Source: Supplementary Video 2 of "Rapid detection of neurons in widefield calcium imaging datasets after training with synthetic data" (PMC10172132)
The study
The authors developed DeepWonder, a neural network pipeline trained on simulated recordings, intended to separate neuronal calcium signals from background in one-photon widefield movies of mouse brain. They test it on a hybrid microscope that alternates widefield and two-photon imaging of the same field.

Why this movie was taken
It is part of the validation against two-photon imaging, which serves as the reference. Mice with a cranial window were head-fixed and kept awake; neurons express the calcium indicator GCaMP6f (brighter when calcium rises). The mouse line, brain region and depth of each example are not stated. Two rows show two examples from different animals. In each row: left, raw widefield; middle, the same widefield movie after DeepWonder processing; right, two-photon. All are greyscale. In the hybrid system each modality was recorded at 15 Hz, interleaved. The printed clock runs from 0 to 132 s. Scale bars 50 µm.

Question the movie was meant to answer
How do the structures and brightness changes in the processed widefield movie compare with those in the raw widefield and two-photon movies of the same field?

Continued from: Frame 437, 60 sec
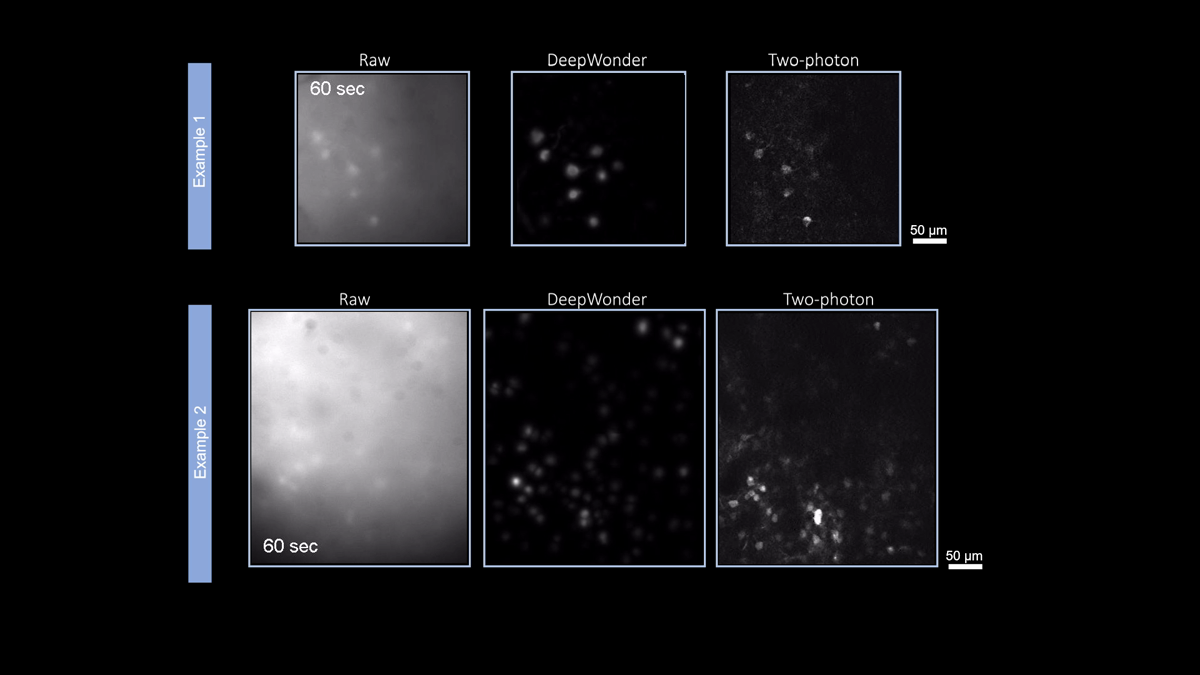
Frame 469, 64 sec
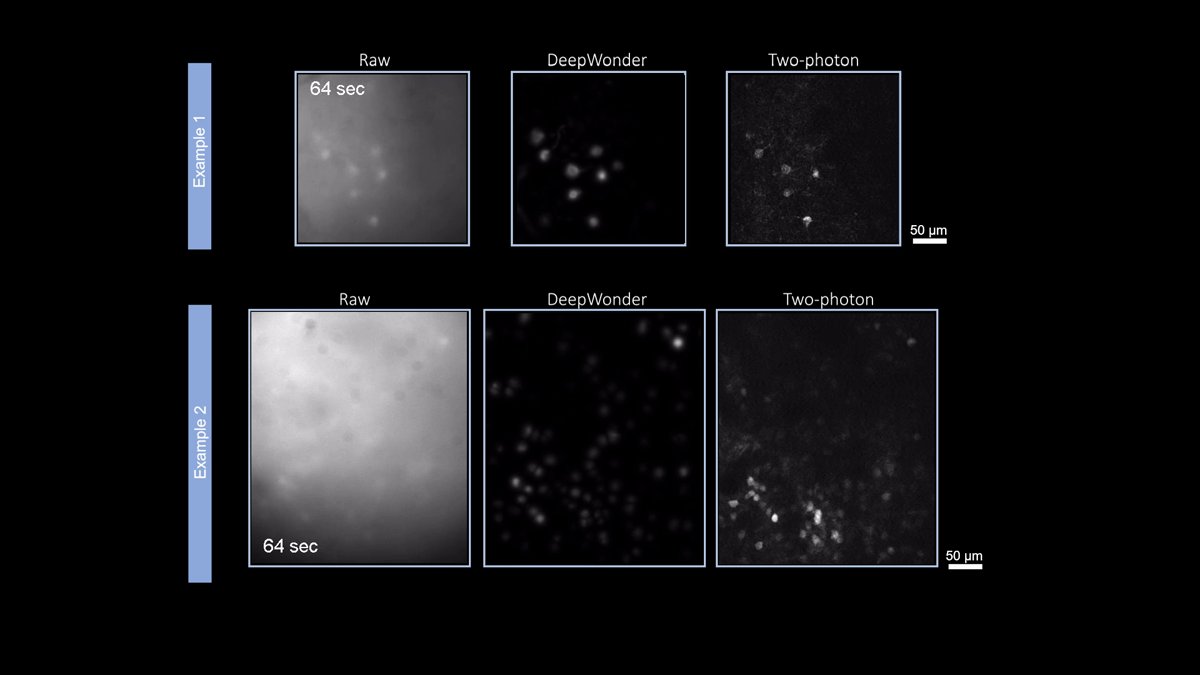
In Example 1, firing moves to the right-central neuron, which brightens from about 60 s and peaks near 62 s in all three views while most neighbours stay quiet; the lowest cell has only a small event near 61 s. Two-photon briefly shows processes lit beside the right-central soma, consistent with spikes carrying calcium into dendrites. Both fade over the next 2 s, the processes first. DeepWonder tracks this somatic event well but omits the processes.

In Example 2, firing passes from one upper-right cell to its neighbour: the first dims as the second climbs to about 62 s in all three views, dimmer on the two-photon display but with the same rise. The lower-left cell stays active until about 62 s, then decays as a soma below and to its right fires near 63 s in both DeepWonder and two-photon; its two-photon signal outlasts the DeepWonder one. A left-side cell peaks near 62–63 s with a clear two-photon counterpart. A cell near the lower right border is bright in two-photon with no DeepWonder signal at all, a likely miss. The raw haze recedes by 64 s, consistent with waning diffuse activity.

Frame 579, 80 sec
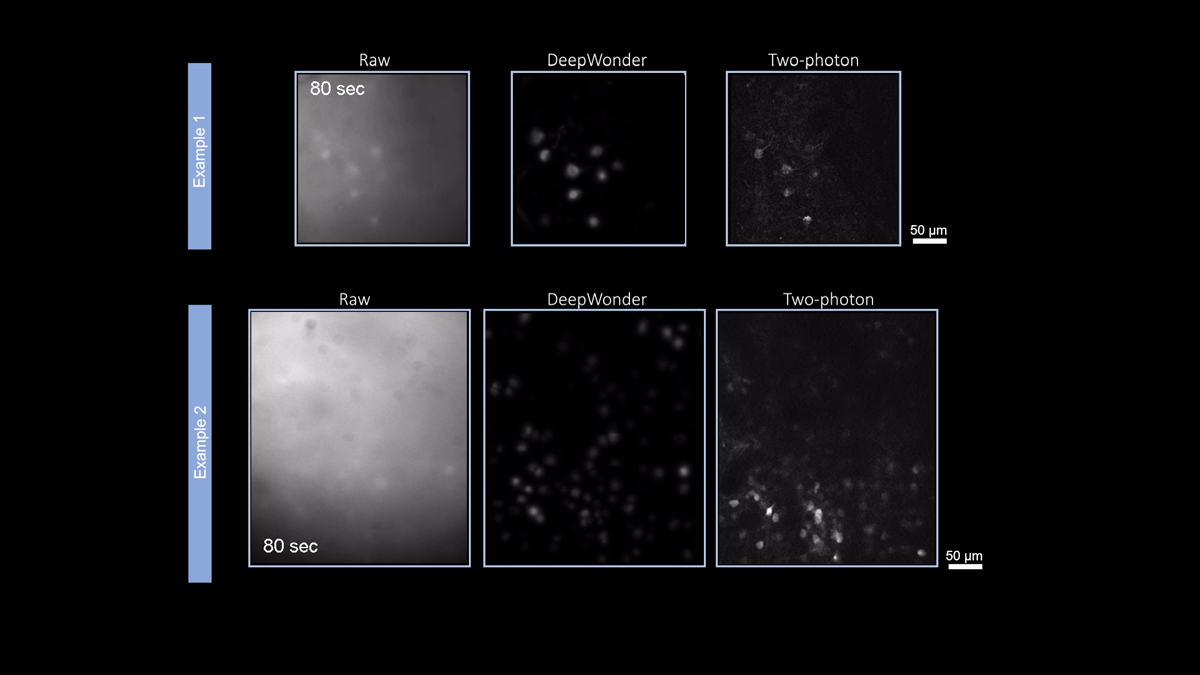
In Example 1, activity narrows to the lowest neuron, which fires twice, near 65–66 s and again near 69 s, while its neighbours stay quiet. Both events appear in all three views. The two-photon soma then fades over the following ten seconds or so, most simply as spiking stops and calcium is cleared. The right-central cell returns to a low level in raw and two-photon; DeepWonder has also returned it to rest, which in that view is still a plainly visible soma.

In Example 2, sparse firing continues through separate cells. The right-edge neuron fires near 69 s and again near 78 s in all three views, dim on the two-photon display but with matching time course, so brightness rather than detection is what differs. A left-central neuron flares near 73 s with a faint two-photon match. A left-side cell at 73 s is strong in two-photon and modest in DeepWonder, and a nearby one at 74 s is faint in two-photon. By 80 s a lower-left soma brightens in DeepWonder and two-photon, beside the cell that was active at 63–64 s, so these close neighbours remain separable. A lower-right-corner soma brightens strongly in two-photon but scarcely in DeepWonder.

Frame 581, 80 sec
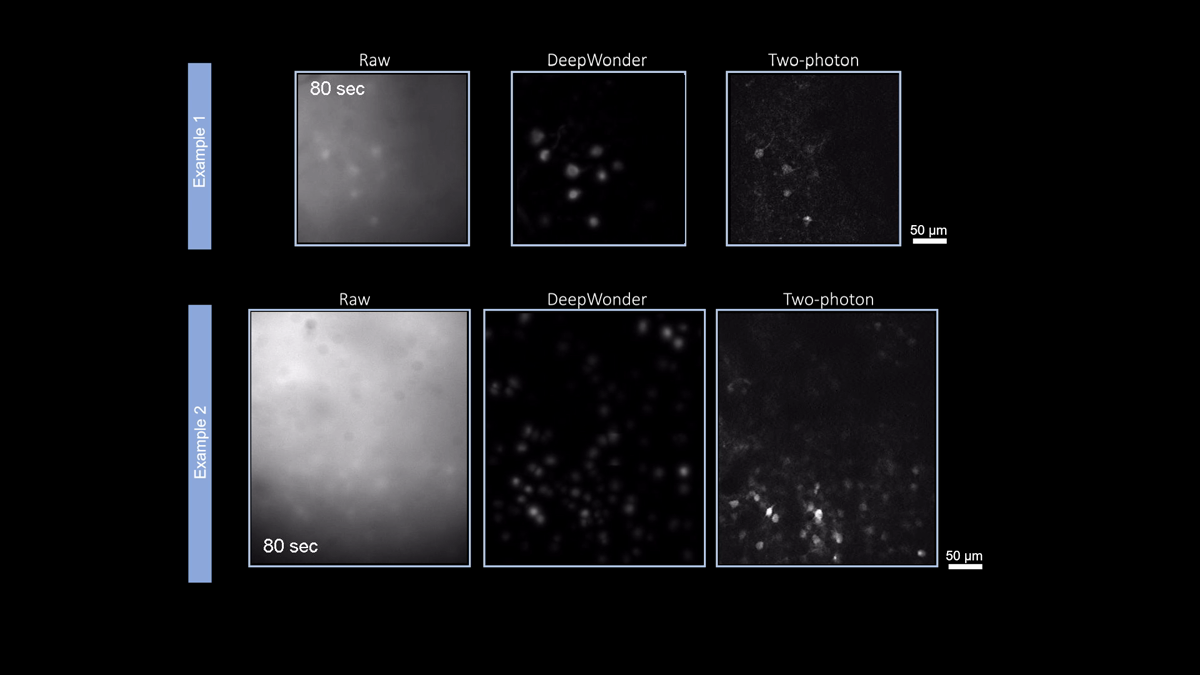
In Example 2, widespread activity probably begins to surge. The raw haze brightens by about 6–7% within the same clock second, by a similar fraction in the bright upper left and along the darker lower border, and the right-edge and lower-middle cells become harder to pick out against it. The fixed dark spots stay in place, which argues against lateral movement. Many neurites and cells filling with calcium together would explain so fast and diffuse a rise, although a focus shift or a blood-volume change is not ruled out. DeepWonder excludes almost all of the haze, but already shows a few somata starting to rise, chiefly one at the upper right, while the right-edge neuron continues its decline. In two-photon, an already bright dense-cluster soma brightens further, with a smaller rise in DeepWonder, so agreement there is in timing more than size.

In Example 1, the somata hold nearly steady in all three views, so no new burst is evident. With little time elapsed, this says nothing about longer-term quiet, but it shows that Example 2's surge has no counterpart here, as expected for a different animal.

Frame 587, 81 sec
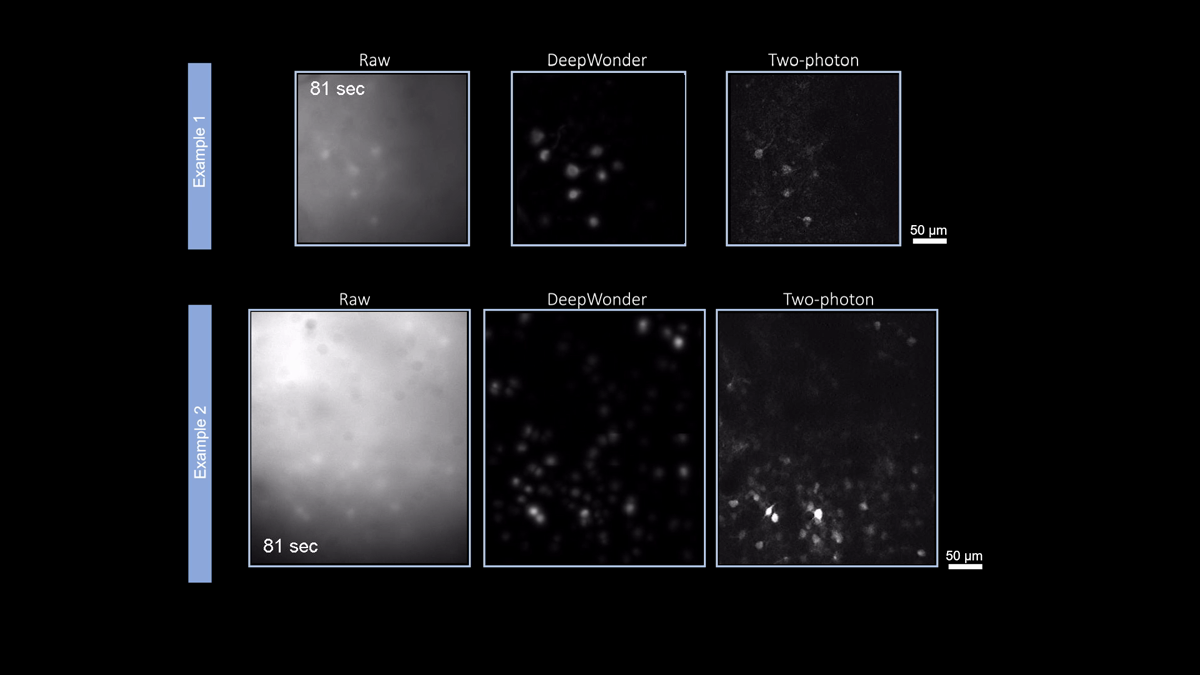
In Example 2, the surge now includes many resolvable neurons, so many cells become active within about a second. The raw haze reaches about 15% above its pre-surge level in bright and dark areas alike, and several somata emerge from it, including two at the upper right and others along the lower edge. DeepWonder brightens two upper-right cells and a lower-middle cell, and two-photon somata brighten at all three positions. The lower-left pair brightens strongly in both, while a dense-cluster soma becomes very bright in two-photon with a smaller DeepWonder increase. Meanwhile the right-edge neuron dims in DeepWonder, as does a neighbour between the two upper-right cells. Such selective changes favour firing in a subset, perhaps through shared input, over uniform change in illumination alone. Blood mainly alters fluorescence by absorbing light (PMC12119086), so less of it could also brighten the haze, and a small focus shift remains possible.

Example 1 stays quiet. Its lowest soma and some neurites dim modestly in two-photon, probably as residual calcium clears, with little change in raw or DeepWonder.

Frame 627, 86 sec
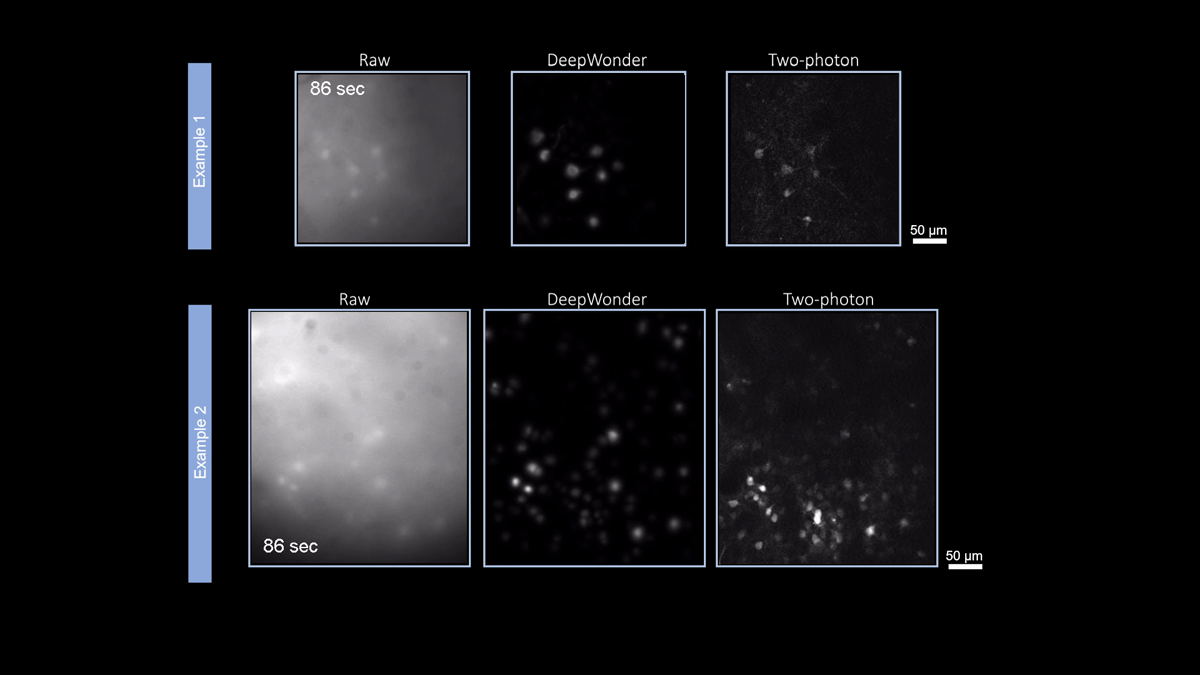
In Example 2, the population surge wanes while firing passes through a new series of neurons. The raw haze peaks near 82 s and then recedes over several seconds, a fast rise and slow fall consistent with calcium entering and clearing from many cells and processes, though a blood-volume or focus change could add to it. An upper-right neuron peaks at about 82 s and a left-side cell near 83 s. The previously active lower-left pair then fades as another pair, above and to its left, brightens to about 85 s. A central cell rises near 86 s, when two lower-right cells are also active. Each has a two-photon counterpart, faint for the central cell, so DeepWonder recovers real somatic events whose timing is independent of the falling haze. One dense-cluster soma fires near 84 s in both views, but stays very bright in two-photon after DeepWonder has let it fall back toward rest.

Example 1 remains mostly quiet. By 86 s, fine processes near the right-central somata are slightly brighter in two-photon, perhaps reflecting local dendritic or axonal activity, with no clear DeepWonder change.

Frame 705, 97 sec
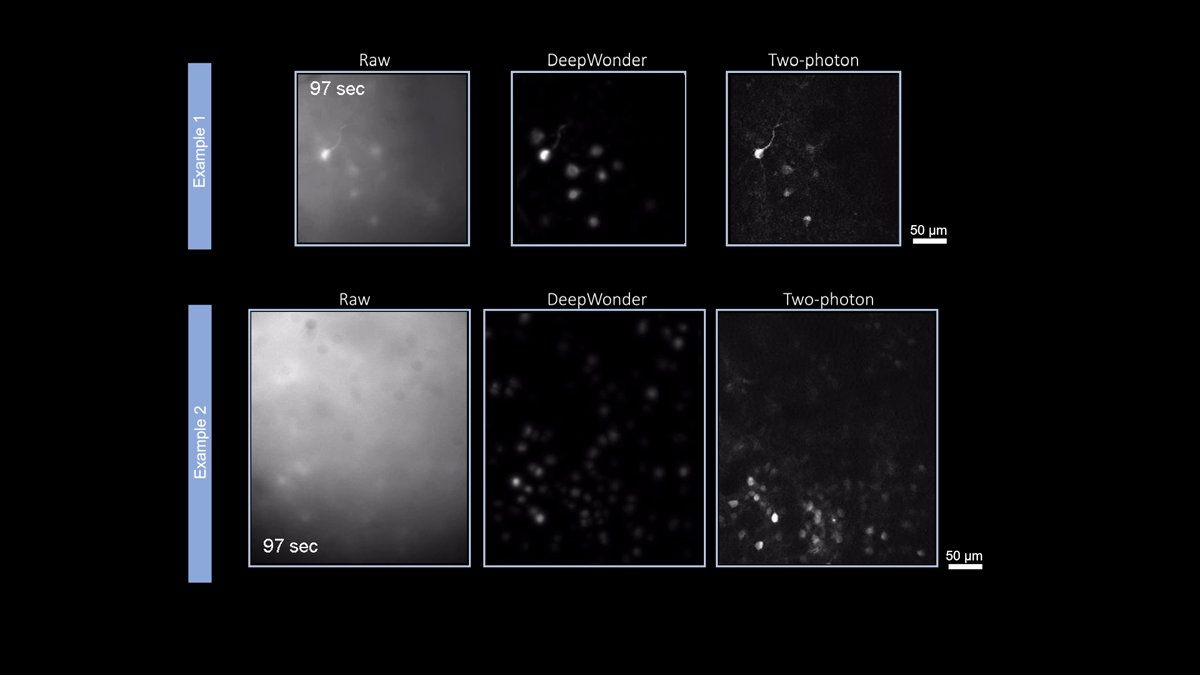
In Example 1, the lower of the two upper-left neurons, quiet until now, fires what is probably a strong burst. It is dim at 95 s, but by 97 s its soma and a long curved process, probably a main dendrite, are bright in all three views while most neighbours stay quiet. Calcium therefore rises along this branch during firing, probably through back-propagating spikes. DeepWonder shows this event clearly, and its dim curved trace seen earlier is this same process, though fainter than in two-photon. Beforehand the lowest cell fires near 91 s, its upper neighbour near 93 s and the upper of the two right-central cells near 95 s.

In Example 2, firing is again sparse as the surge's haze recedes. A lower-left neuron fires near 88 s and again near 97–98 s, and another near 95 s. A further lower-left cell has a single large event near 93 s. All have two-photon matches. A left-side cell near 94 s glows in raw and DeepWonder with a faint match, probably lying mostly out of that plane. The long-bright dense-cluster soma finally dims in two-photon, so its signal was activity rather than just strong expression.

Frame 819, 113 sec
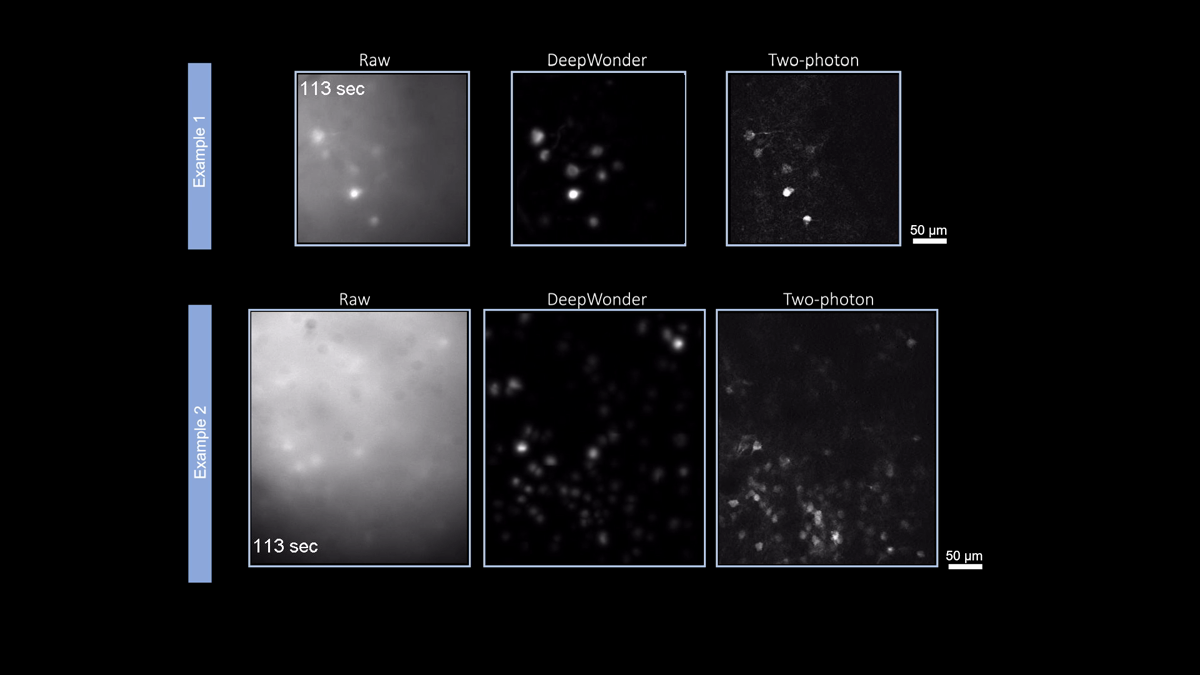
In Example 1, firing passes between cells. The burst at 97 s is largely over by 100 s: its dendrite fades first, its soma next. Around 101 s the upper of the two upper-left neurons fires, with a dim far-right cell flaring for the first time in all three views; the lowest cell fires near 99, 104 and 109 s. The lowest cell's upper neighbour then rises from about 106 s and stays intense through 112–113 s, longer than one GCaMP6f transient, so spiking was probably sustained. By 113 s the upper of the two upper-left neurons is active again. DeepWonder separates it from the neighbour that burst at 97 s. Two-photon and faint raw signal show a process extending from it; DeepWonder largely omits it.

In Example 2, the right-edge cell fires at 100 s with a clear two-photon match, as do upper-right neighbours at 100–103 s, more faintly. After a quieter spell, several cells are active together at 113 s. The left one matches two-photon, where processes brighten too; the upper-right match is modest and the central one faint. The haze strengthens again, suggesting wider recruitment.

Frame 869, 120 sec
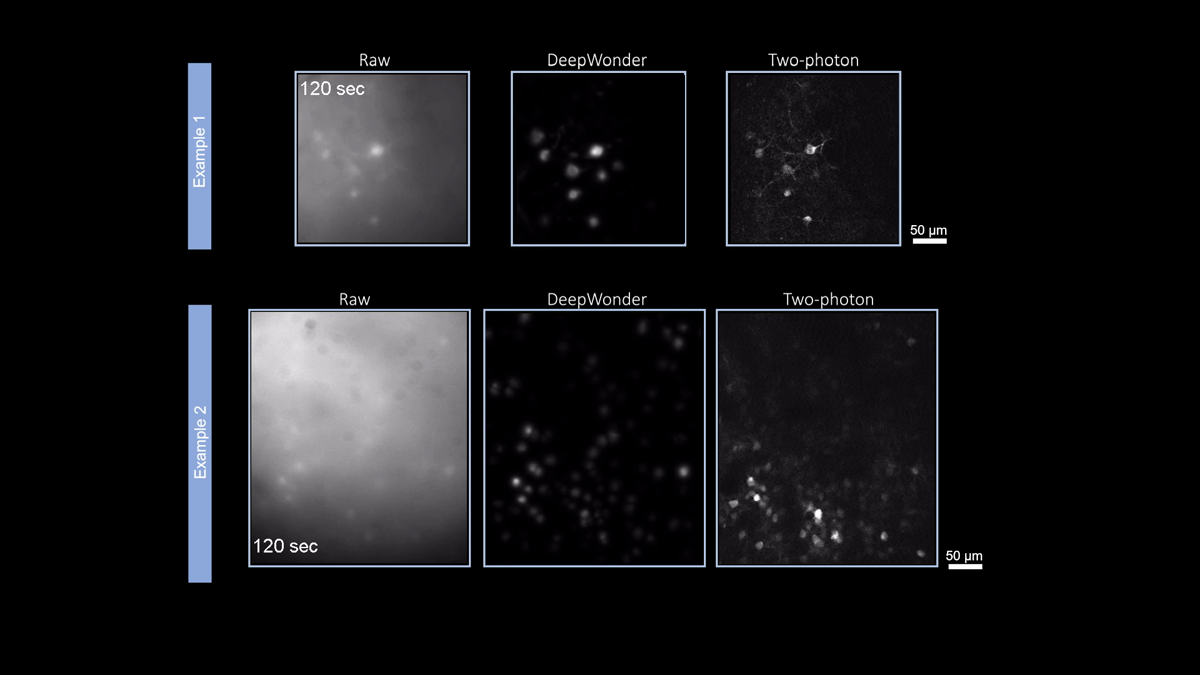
In Example 1, two bursts end and firing then passes to the upper of the two right-central neurons, not the one that burst at 62 s. The upper of the two upper-left somata peaks near 114 s and, like the lowest cell's upper neighbour, loses most of its excess raw signal by about 117–118 s, as calcium is cleared faster than spikes admit it; the neighbour's two-photon soma falls more slowly. After a few quiet seconds, the right-central soma flares between 119 and 120 s in all three views. Two-photon shows its branching processes lit too, probably by back-propagating spikes; DeepWonder captures the soma but omits most of this arbor.

In Example 2, the joint activity disperses into sequential firing. The left cell and the upper-right one fade over several seconds. A lower-left soma peaks near 117 s and its upper-left neighbour by 119 s, both with clear two-photon matches. A cell above them at 119 s has a faint match, and the right-edge cell at 120 s a modest one. A dense-cluster soma stays far brighter in two-photon. The haze recedes, consistent with waning diffuse activity.

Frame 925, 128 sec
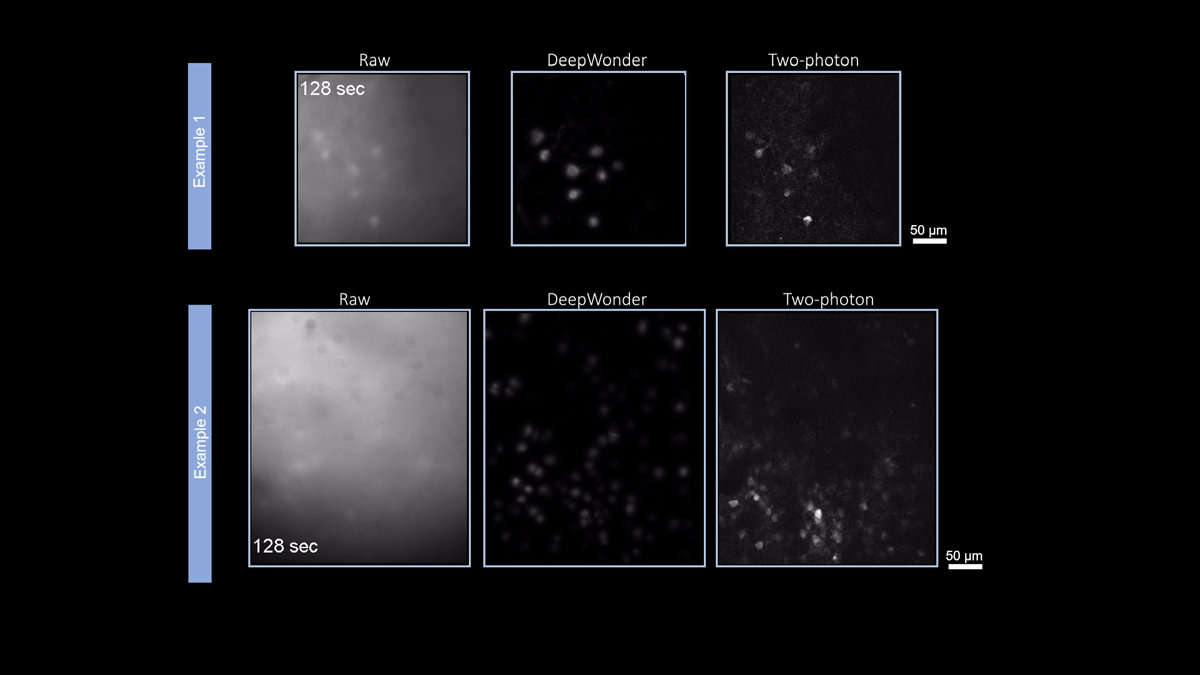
In Example 1, the right-central neuron's burst ends and, after a quiet spell, two other cells fire. The right-central soma loses most of its excess signal by 123 s in all three views and its dendrites fade from two-photon, as calcium is cleared once spiking stops or slows. The upper of the two upper-left neurons then fires near 125–126 s, plainest in raw, and the lowest soma by about 126 s, staying bright at 128 s in two-photon. DeepWonder registers both as small, brief rises, so it detects these modest events but understates their size and duration.

In Example 2, the lower-left neurons and the right-edge cell have faded by about 123 s, leaving few strongly active cells in DeepWonder. A left-side cell fires briefly near 126–127 s in DeepWonder, with a raw glow and a faint two-photon rise. A central cell near 124–125 s is clear in raw and two-photon but reduced in DeepWonder. In two-photon, the brightest dense-cluster soma dips near 124 s, then brightens by 127 s, suggesting renewed firing; DeepWonder shows a smaller rise that is nearly gone by 128 s.

